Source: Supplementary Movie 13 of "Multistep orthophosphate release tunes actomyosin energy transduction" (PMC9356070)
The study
The authors combine molecular modelling, single-molecule fluorescence, mechanokinetic simulation and high-speed atomic force microscopy (AFM) to ask how release of phosphate from myosin II relates to the power-stroke, the swing of its lever arm.

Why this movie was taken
It is one of the raw AFM movies (Movies 8-17) behind the lever arm measurements. Purified rabbit skeletal muscle actin filaments lie on a lipid bilayer on mica, with heavy meromyosin (HMM, a two-headed myosin fragment) added. There are no cells and no fluorescent markers: the colour scale is surface height, brighter being higher. Three recordings are shown side by side; the left and middle ones are black by the last frame. Printed clock 0.5 to 22.0 s over 44 frames, about 0.5 s per frame. Scale bar length is not given for this movie. The nucleotide condition is also not given; the study used ADP alone, ADP with metavanadate (a phosphate analogue) or ADP with para-aminoblebbistatin. The frame rate suggests a slower-scan recording (2 frames per second), possibly with ADP-metavanadate.

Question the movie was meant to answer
What do actin-bound myosin heads and their lever arms do over time under these imaging conditions?

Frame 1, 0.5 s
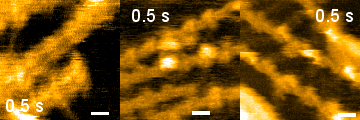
Actin filaments lie on a lipid bilayer, where heavy meromyosin can dock onto them. Each HMM molecule has two motor heads joined by a short coiled-coil tail, and each head carries a lever arm bound to light chains. In the normal cycle a head holding ADP and phosphate binds actin weakly, then strongly. Its lever arm swings, phosphate and then ADP leave, and fresh ATP detaches it. The study asks how the swing is ordered relative to phosphate release. ADP alone should favour heads that have completed the main stroke, whereas metavanadate or para-aminoblebbistatin is used to favour earlier states. The condition is not stated here, but the left recording is reused in the study's Movie 14, its comparison of 2 and 6.7 frames per second, apparently made with ADP-metavanadate; that state is therefore likely, at least there.

At the start, filaments already cross all three recordings, some apparently single and others merged into broader, higher bundles. In the close-up, one filament carries raised swellings along its side, with a stubby projection reaching over the bare bilayer. These are probably bound HMM, the projection perhaps a lever arm or tail, though a crossing or neighbouring filament could contribute. The tallest compact peaks in the middle recording may be HMM on top of filaments, or clumped protein. A single scan cannot show lever arm direction or whether heads stay attached; that needs the same sites followed over time.

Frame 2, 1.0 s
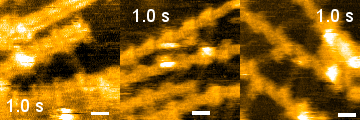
Over this half-second, most of the actin–HMM assembly stays put. In the middle recording the filaments keep their arrangement and the three tall peaks remain at the same sites, as expected if they are HMM in long-lived, strongly bound states. Clumped protein stuck to the filaments would persist too, so this does not establish the nucleotide state. The upper filament now shows a row of low bumps, probably bound heads, although actin's own helical repeat could contribute.

In the left recording, the filaments, their peaks and a blunt end all move the same way. That is most simply the imaged area drifting, not myosin sliding actin, and the protein-rich strip below has come into view rather than assembled. A smaller common shift probably affects the right recording. There, the tall peak on the central filament has become a low swelling: a head may have let go or flattened, but one scan cannot tell. No lever arm swing can be identified.

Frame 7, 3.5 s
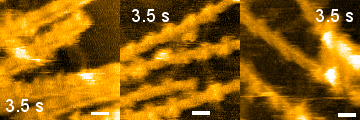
HMM attachments of different lifetimes share actin that itself stays in place. In the middle recording, the tall peak on the right of the second filament holds to 1.5 s and is lost by 2.0 s, leaving a low shoulder on intact actin, and the peak beside the upper filament also disappears. The third original peak, farther back on the second filament, loses height but keeps its site through 3.5 s, so this protein, probably HMM, is comparatively firmly bound. Other tall peaks appear at new sites for a single scan, probably loosely held protein touching down briefly. The stubby projection from the upper filament stays throughout.

In the left recording, a thin, low strand spans the bare bilayer between the blunt-ended filament and the protein-rich strip below, at nearly the same place from 1.0 to 3.5 s. HMM bridging the two, one head on each side, would look like this, but the strand shows no head or lever arm outline.

In the right recording, the knob on the flank of the central filament persists to 2.0 s, then is gone by 2.5 s, leaving a smooth filament. An HMM molecule probably let go; whether the AFM tip pushed it off cannot be told. No lever arm swing is resolved.

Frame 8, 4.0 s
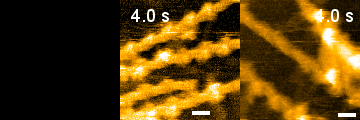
The left recording ends here, so its blank panel says nothing about actin or HMM. In the middle recording, the actin filaments hold their arrangement and their raised bumps stand out more clearly. The bumps are not new: they sit at the same places as in the preceding scans, so no wave of HMM has bound along every filament. On the upper and second filaments they repeat about every 1.2 scale bars. Bare actin imaged by high-speed AFM on other samples peaks once per half helical turn, every 36.8 nm (PMC4337605), so actin's own repeat, or heads bound once per repeat, could explain them; the bar length is not given, so the match cannot be tested directly.

One tall peak on the second filament has now kept its site since the start, about 3.5 s, and is compact again. This protein, probably HMM, is the longest-held compact attachment seen so far on that filament. The stubby projection below the upper filament is still present, though less distinct.

In the right recording, the central filament remains smooth, so no head has visibly rebound, and the tall protein masses at its junction with the neighbouring bundle persist. The lower filament shows an irregular edge and a dark notch, perhaps bound HMM or a second strand beside it. No lever arm swing is resolved.

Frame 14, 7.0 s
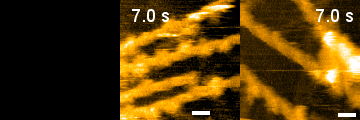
HMM attachments of very different lifetimes continue to share the same stationary actin. In the middle recording, the tall protein on the second filament holds its site through 6.5 s, then is missing at 7.0 s. It had been there since the first scan, about 6 s, and one or more HMM molecules have probably let go. All the relief flattens in that last scan, though, with streaking along the upper filament, so a change in tip contact may have hidden it. From 5.5 s a lower bump stands about one scale bar farther along the same filament, just below the upper filament's stubby projection, and it remains at 7.0 s. The broad swelling on the lowest filament stays put, only fainter at the end, as expected for firmly bound HMM or a filament junction.

In the right recording, a thin, faint strand joins the central filament to the neighbouring bundle around 5.0–5.5 s, and another slants between them at 6.5 s. These are perhaps HMM briefly reaching between filaments. A tall knob on the lower filament lasts one scan, whereas its notched edge persists, favouring a stable structure there. No lever arm swing is resolved.

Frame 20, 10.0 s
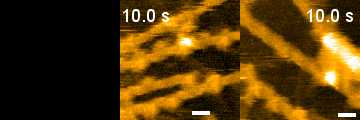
HMM, or a flexible part of it, repeatedly occupies a new stretch of the second filament in the middle recording, about one scale bar farther along than the protein lost at 7.0 s. A tall peak is there at 7.5–8.0 s, where a lower bump had stood since 5.5 s. It is missing at 8.5 and 9.0 s, then back at 9.5–10.0 s. At 8.5 s alone, a similar peak sits further along the same filament. One molecule could be rebinding nearby, or separate ones exchanging; raising and lowering of a head or tail, or changing tip contact, could also make the peak blink. The earlier site stays empty, so that protein either left or moved here.

The stubby projection of the upper filament reaches the peak at 8.0 s and again at 9.5–10.0 s, and the join is weaker when the peak is away. This is what HMM bridging two filaments, one head on each, could look like, although the heads are not resolved. A swelling further along the upper filament weakens after 8.0 s and is gone by 9.5 s, consistent with unbinding.

In the right recording, two bumps on the central filament last only the 7.5 s scan, probably brief contacts, while the tall junction masses persist. No lever arm swing is resolved.

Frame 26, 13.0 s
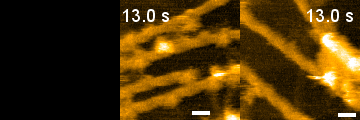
A tall attachment, probably HMM, relocates along the second actin filament in the middle recording and then stays put. The peak shifts over successive scans from 10.0 to 11.5 s, by about 1.2 scale bars, then holds through 13.0 s. Its new place matches, within a small fraction of a bar, the site held by tall protein until 6.5 s, so the same short stretch of actin is occupied twice. As the peak leaves, its link to the upper filament is lost by 10.5 s, as expected if HMM had bridged the two and let go on one side. The filaments keep their positions, so drift does not explain this. Weakly held heads may have released and rebound, but tip pushing or exchange between molecules could look the same. Such a large displacement is unlikely to be a single lever arm swing.

The swelling on the lowest filament, which I read as firmly bound HMM or a junction, is gone by 12.0 s. From 11.5 s a tall mass stands at the edge of the field below, with a faint strand running to that filament, and a tall, streaked peak appears on the filament at 13.0 s, perhaps rebinding.

In the right recording, the lower filament's rough edge becomes smoother by 12.5 s, suggesting loss of side-bound protein, while a side branch and the junction masses remain. No lever arm swing is resolved.

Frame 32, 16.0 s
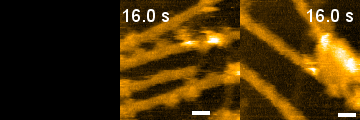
A tall protein, probably HMM, that had held its place on the second actin filament in the middle recording leaves in a single step. It stays at one site through 15.0 s, more than 3 s since it settled. By 15.5 s the site is empty and two tall peaks stand further along the same filament, both still present at 16.0 s. Both use places occupied before, the nearer at 7.5–10.0 s and the farther at 8.5 s, which suggests preferred landing sites. The nearer one rises where low, streaked material had flickered since 14.0 s, perhaps a flexible, partly attached molecule that then became firmer. Release and rebinding, arrival of other molecules or pushing by the tip could all explain this; the jump exceeds a scale bar, too far for a lever arm swing.

The peak on the lowest filament is gone by 14.0 s, while a tall mass just further along it, first seen at 13.0 s, stays. From 14.0 s a faint strand spans the gap between the second filament and the end of the third, and the strand below the lowest filament persists, both possibly bridging HMM.

In the right recording, the side branch on the lower filament fades away. The lower junction knob breaks into scattered peaks at 15.0 s and is lost by 15.5 s, so not all the junction masses I called persistent were. The actin stays intact throughout, so the attached protein is what turns over.

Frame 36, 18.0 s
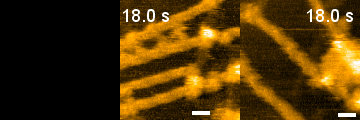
HMM appears to settle on one site of the second filament in the middle recording. Of the two tall peaks there, the nearer is gone by 16.5 s, so its firmer attachment was brief. The farther one shifts back by about half a scale bar, then holds through 18.0 s, where a tall peak had stood in the first three scans. This step is smaller than the earlier jumps, but rebinding, a changed head posture or tip pushing could produce it, so it cannot be called a lever arm swing.

The faint strand from the second filament to the end of the third persists through 18.0 s, now about 4 s, and leaves the second filament close to the settled peak. HMM with one head on each filament would give this arrangement. From 17.0 s, material also joins the end of the third filament to the lowest one, and a tall peak stands on this link at 18.0 s; bridging HMM or a shifted filament end could explain it.

In the right recording, a small protein at the tip of the central filament flickers, probably a loosely held molecule. At 18.0 s the filaments and junction are displaced together and skewed, which indicates drift during the scan rather than actin sliding.

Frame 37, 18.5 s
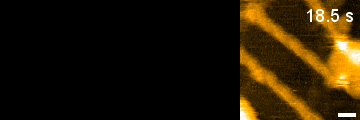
The actin–HMM assembly in the right recording keeps its layout while the imaged area drifts. The central filament, the lower filament and both tall junction peaks are displaced the same way, and structures scanned lower down move farther. This skew fits continued drift during the scan; myosin sliding actin would not shift every filament and its attached protein in step. The tall mass now at the lower corner has most simply been carried into view, not newly bound; a similar mass lay there in the first scan, before the field first drifted.

Both junction peaks remain attached to the protein-rich mass. The upper one has been there since the start, whereas the lower is probably the protein that had been flickering at the central filament's tip, since the original lower knob was lost by 15.5 s. It is still streaked, perhaps because part of it is loosely held. The central filament stays smooth, with no visible new HMM along it. A swelling stands out on the upper part of the lower filament, possibly a bound head, but a later scan must confirm it.

The middle recording has ended, so the lifetime of its possible bridges and of the HMM that had settled on the second filament is unknown. No lever arm swing is resolved.

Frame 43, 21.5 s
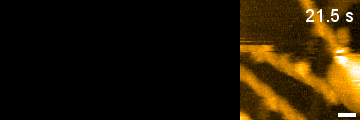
The central actin filament in the right recording comes loose at its far end and bends toward its lower neighbour. Through 20.0 s it is straight with a broad end. By 20.5 s that end is lost or bent aside, and by 21.0 s the filament lies at a new angle, streaked as if mobile. The whole field shifts once, at 20.0 s, but afterwards the lower filament keeps its place and direction, so drift cannot explain the bend. Tip force may have broken or freed a weakly held stretch, or an attachment at the end may have let go by itself; nothing shows a myosin stroke pulling it.

A faint strand, perhaps bridging HMM, links this filament to the neighbouring bundle from 19.0 to 20.5 s, then gives way to streaks. The far end had already come loose while the strand still held, so losing this link did not start the loosening. At 21.5 s a tall knob sits near its attachment, possibly collapsed or newly bound HMM, and the lower junction peak is gone.

The lower filament's swelling, probably HMM, moves about a scale bar along the actin by 19.0 s, then holds its site through 21.5 s. Rebinding, exchange or pushing could explain that jump, which is too far for a lever arm swing.

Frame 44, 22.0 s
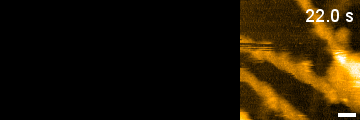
The loosened stretch of the central actin filament is still moving, now faster than one scan can follow. Near its far end the filament appears and vanishes between neighbouring scan lines, and a segment shows beyond the flicker at the recording's edge. This favours a stretch bent aside and mobile rather than lost, although poor tip contact could add to the flicker.

The tall knob on this filament is reduced to a low, streaked shoulder. It was therefore a brief state, perhaps HMM letting go, flattening or being pushed by the tip. The lower filament's swelling, probably HMM, keeps its site, now about 3 s since it settled, and the upper junction mass remains.

Over the whole movie, protein attached to actin, probably HMM, ranged from single-scan contacts to an attachment of about 6 s. Tall protein on the middle recording's second filament moved between a few recurring sites, and faint strands, perhaps bridging HMM, joined neighbouring filaments for seconds at a time. No individual lever arm was resolved, so this view does not establish swing direction, timing or nucleotide state.

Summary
Heavy meromyosin (HMM) binds actin through two heads, each with a lever arm that swings during the power-stroke. Nucleotide state sets how tightly the heads hold; it is not stated here, but the left recording is reused in the study's scan-speed comparison, apparently made with ADP-metavanadate. Across the three recordings, which end near 4, 18 and 22 s, the actin mostly stays in place while attached protein, probably HMM, turns over. In the right recording, a knob on the central filament is lost by 2.5 s, leaving smooth actin. In the middle recording, a tall protein on the second filament holds one site from 0.5 to 6.5 s. A peak then blinks about a scale bar farther along (7.5–10.0 s), moves to the first site by 11.5 s and stays until 15.0 s, and is replaced by two farther along; one settles half a bar away and is there at 18.0 s. Faint strands join neighbouring filaments in all three recordings. In the right recording, the central filament loosens from about 20.5 s and is still mobile at 22.0 s, whereas a swelling on its lower neighbour holds its site.

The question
The movie answers partly for attachment and not at all for lever arms. Protein on actin, probably HMM, ranges from single-scan contacts (7.5 s, right recording) to attachments of about 6 s (0.5–6.5 s, middle) and 3 s or more (11.5–15.0 s, middle; 19.0–22.0 s, right). Release, return and relocation occur on otherwise stationary filaments, but rebinding, exchange between molecules and pushing by the tip cannot be separated. The jumps of about a scale bar or more are too large for a lever arm swing. No individual lever arm is resolved at two scans per second, so swing direction, timing and order relative to phosphate release remain open, and these frames cannot confirm the nucleotide state.

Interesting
First, tall protein reuses the same few sites on the middle recording's second filament: one at 0.5–6.5 and 11.5–15.0 s, a second at 7.5–8.0, 9.5–10.0 and 15.5–16.0 s, a third at 0.5–1.5 and 16.5–18.0 s. One molecule could rebind nearby, or bound heads could make adjacent actin more receptive; HMM is known to bind actin cooperatively under some conditions (PMC5071871). I am confident of the reuse, not the cause. Sparse, labelled HMM and varied tip force would help separate these.

Second, these three sites lie about 1.2 scale bars apart, the same spacing as the regular bumps on the upper and second filaments, which keep their positions from about 1.5 to 6.5 s. Bare actin peaks every 36.8 nm, once per half helical turn, in other high-speed AFM work (PMC4337605). HMM may therefore land where subunits face favourably, and jump by one half turn. Two further peaks (8.5 and 15.5–16.0 s) fall between these places. Confidence is moderate for the spacing and low for the cause, because the bar length is unknown and the bumps could be actin or bound heads. Calibrated scans of the same filament before and after adding HMM would test this.

Third, faint strands link neighbouring structures and can last seconds (1.0–3.5 s, left; 14.0–18.0 s between the second and third filaments, middle; 19.0–20.5 s, right). In the middle recording, the upper filament's projection reaches the tall peak at 8.0 and 9.5–10.0 s and is parted from it at 10.5 s, when the peak moves off. Two-headed HMM may crosslink actin, one head per filament, but in the right recording the filament loosened before its strand was lost, so anchoring is not shown. Confidence is moderate that the links are real and low to moderate that they are HMM; comparing HMM with single-headed S1 and bare actin at matched forces would test it.

